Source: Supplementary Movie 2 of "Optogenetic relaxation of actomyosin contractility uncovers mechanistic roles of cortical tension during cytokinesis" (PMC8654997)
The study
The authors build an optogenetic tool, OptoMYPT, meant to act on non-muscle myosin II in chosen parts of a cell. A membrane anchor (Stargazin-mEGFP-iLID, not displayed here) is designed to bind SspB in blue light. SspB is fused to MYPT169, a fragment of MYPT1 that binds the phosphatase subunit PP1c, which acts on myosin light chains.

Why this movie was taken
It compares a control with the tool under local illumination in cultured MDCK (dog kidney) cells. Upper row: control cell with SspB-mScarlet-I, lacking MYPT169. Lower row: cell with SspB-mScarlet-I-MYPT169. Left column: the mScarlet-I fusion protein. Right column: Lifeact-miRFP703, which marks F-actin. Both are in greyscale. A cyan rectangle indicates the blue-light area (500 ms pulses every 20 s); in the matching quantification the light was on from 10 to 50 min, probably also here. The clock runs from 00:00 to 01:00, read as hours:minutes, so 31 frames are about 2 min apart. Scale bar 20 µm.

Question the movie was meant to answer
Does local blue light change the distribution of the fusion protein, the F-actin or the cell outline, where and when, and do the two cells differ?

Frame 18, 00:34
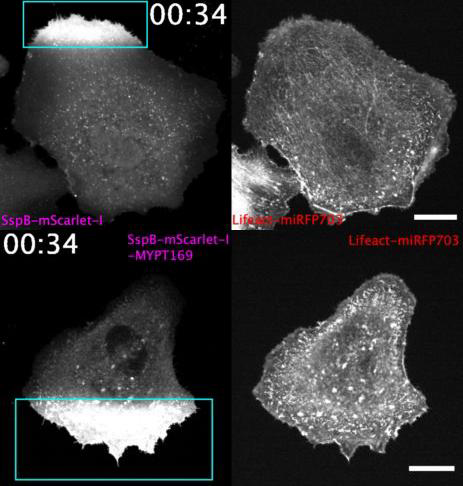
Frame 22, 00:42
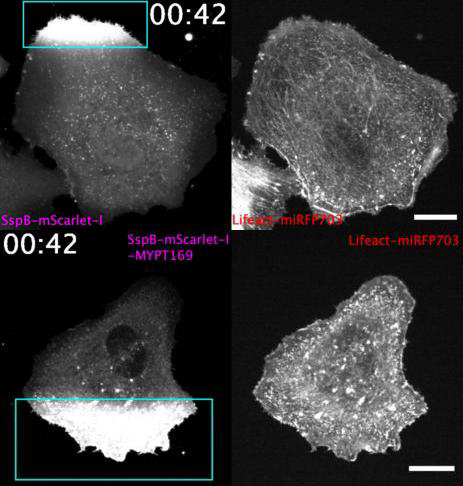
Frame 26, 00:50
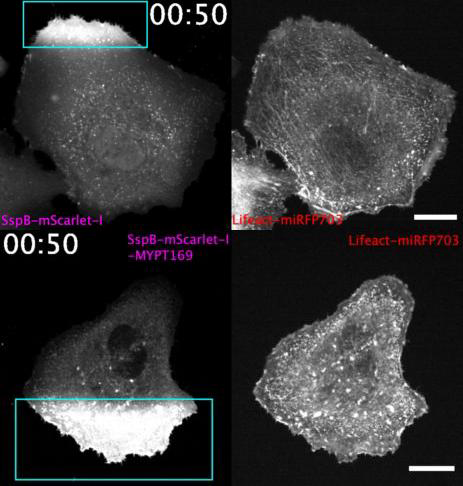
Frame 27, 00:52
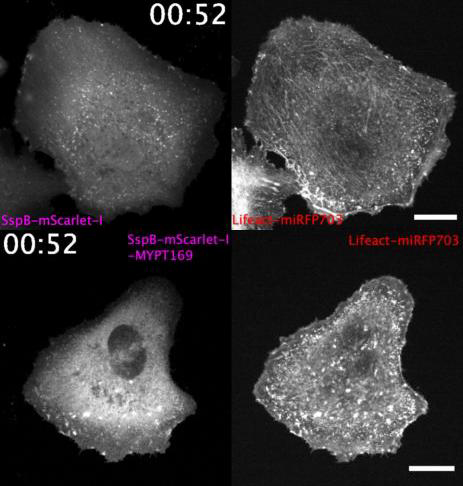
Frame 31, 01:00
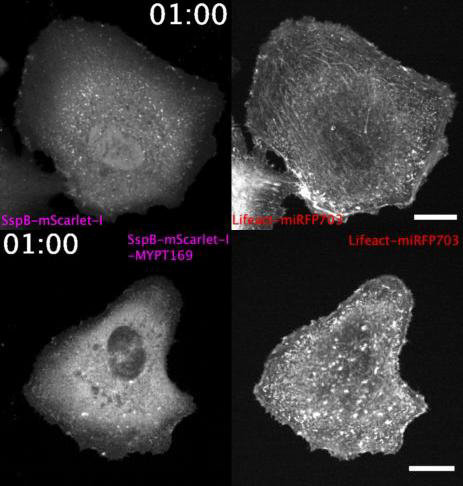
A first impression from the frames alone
Growth stops around light-off, but the gained margin does not retract for ten minutes. Seen: most fusion leaves by 00:52, yet the front at 01:00 stays within a fraction of a micrometre of its 00:50 position on average. Advance had already slowed from about 00:42. Inference: a short relaxation may be converted into a lasting shape change by new adhesions, or local contractility may recover much more slowly than recruitment reverses. Arrest without recoil would separate what permits spreading from what maintains it. It might also mean the cell had simply reached a new spread limit.

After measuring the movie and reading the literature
Light-induced cell bulge stays after light off
A cell edge that advanced in blue light stays almost where it is for ten minutes after the light goes off, as the paper already says, but it had begun to stall before the light ended and similar stalls occur under unbroken light, so the hold does not by itself show a lasting shape memory.

The cause of the hold cannot be decided here: nothing that reports adhesion, myosin phosphorylation or traction was recorded after light-off, and no dark tail lasts beyond ten minutes. What follows separates what is seen from that.

Seen: in the one OptoMYPT cell the mean front stands 5.94 µm beyond its 00:10 position at 00:50 and 5.67 µm at 01:00; the lit area falls from 1515 to 1492 µm2. The fusion protein meanwhile leaves quickly, the lit/unlit ratio dropping from at least 3.97 to 1.27 in one frame and to about 1.0, though not to its initial 0.54. Drift and threshold do not explain it. Stretches of edge move 1-2 µm both ways and cancel.

The timing weakens the causal reading. The lit area grew 13 µm2/min before light came on, kept that rate to 42 min and slowed at about 45 min, before light-off. The paper's kymograph of this cell flattens near 35 min.

Three of three comparisons slow with no light-off. The Movie 3 cell, lit to the end, peaks at 48 min and then loses 5.4±0.7 µm2/min. In Movie 4, under unbroken global light, MYPT169-expressing cells reach 1.10 of their starting area at 40 min but only 1.13 at 60 min; uninduced cells stay near 1.0. The NIH3T3 edge of Movie 5 plateaus about 20 min before its light ends; its loss of 1.1 µm in nine dark minutes is within the swings seen earlier. A control cell also spreads 10-11 µm at an unlit edge and holds within about 1.4 µm for over half an hour.

Evidence the other way: Movie 3 shrinks faster than this cell, so light-off might even stabilise; and in Fig. 2g about 5 of 12 cells still rise in the dark and about 3 fall (by eye). A single common plateau does not explain that spread. I put the spreading plateau at about 60%, an adhesion ratchet at 20% and slow myosin recovery at 15%.

The paper already reports the hold: "The protruding membrane was subsequently maintained under dark conditions", with Fig. 2f showing this cell and Fig. 2g twelve; Supplementary Fig. 5b shows the NIH3T3 protrusion still present at 00:43 in the dark. The best contrast is PMC4766498, where fibroblast edges retract at once on Y-27632 washout; PMC5309899 reports reversible relaxation in MDCK. Cell, tool and geometry differ. Ending light in mid-growth, with a dark period of an hour, would be the deciding test.

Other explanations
(a) Adhesion ratchet: new adhesions hold the edge against recovered contractility (about 20%; untested). For: recruitment mostly falls in 2-4 min yet no recoil; Y-27632 washout in fibroblasts gives immediate retraction (PMC4766498). Against: an edge without MYPT169 holds too (1 cell), and about 3 of 12 plotted cells fall after about 45-50 min. 
(b) Myosin rephosphorylation much slower than loss of recruitment (about 15%; untested). For: no phospho-myosin reading in the dark; the lit/unlit ratio stays above its start; about 5 of 12 cells go on rising in the dark. Against: another optogenetic relaxation in MDCK is reversible within 20 min dark intervals (PMC5309899), but by another tool. 
(c) Ten minutes is too short and a slow retraction has begun (-2.1±0.4 µm2/min); compatible with all of the above. Movie 3 shows a larger loss under light, so the drift is not specific to darkness. 
(d) Drift, threshold or saturation artefact (below 5%): thresholds agree, drift 0.3 px or less, outline taken from Lifeact.

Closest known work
Nearest: PMC8654997 (source, opened): same observation, stated and plotted in the same cell and 12 cells. Left as new: only that the stall starts before light-off and that the flat mean mixes rising and falling cells; both can be read from its own Fig. 2. 
PMC4766498 (opened, passages): 30 min Y-27632 pulse in REF52 fibroblasts; protrusion without stalling, then retraction immediately after removal. Same logic, opposite outcome; different cell, drug, whole-cell treatment. 
PMC5309899 (opened, passages): optogenetic RhoA up/down in MDCK; traction, stress fibres and vinculin changes reversible; does not test a free edge after local phosphatase recruitment. 
PMC8061695, PMC5477492 (not opened, search summaries only): irreversible shape change review; RhoA and stress-fibre elasticity.

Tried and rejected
Threshold (35, 45, 60) as source of the plateau: rejected. Drift: rejected. Slow release of the fusion as cause: mostly rejected, 3.97 to 1.27 in one frame, but the ratio never returns to 0.54. Light-off as the trigger of the stall: not supported, breakpoint about 45 min, kymograph flat near 35 min. Light-on as a clear trigger of growth in this cell: not shown, 13 µm2/min already before light. Movies 3, 4, 6 as light-off tests: rejected, light on to the end. My first statement that the control edge holds within 0.5 µm: corrected to about 1.4 µm.

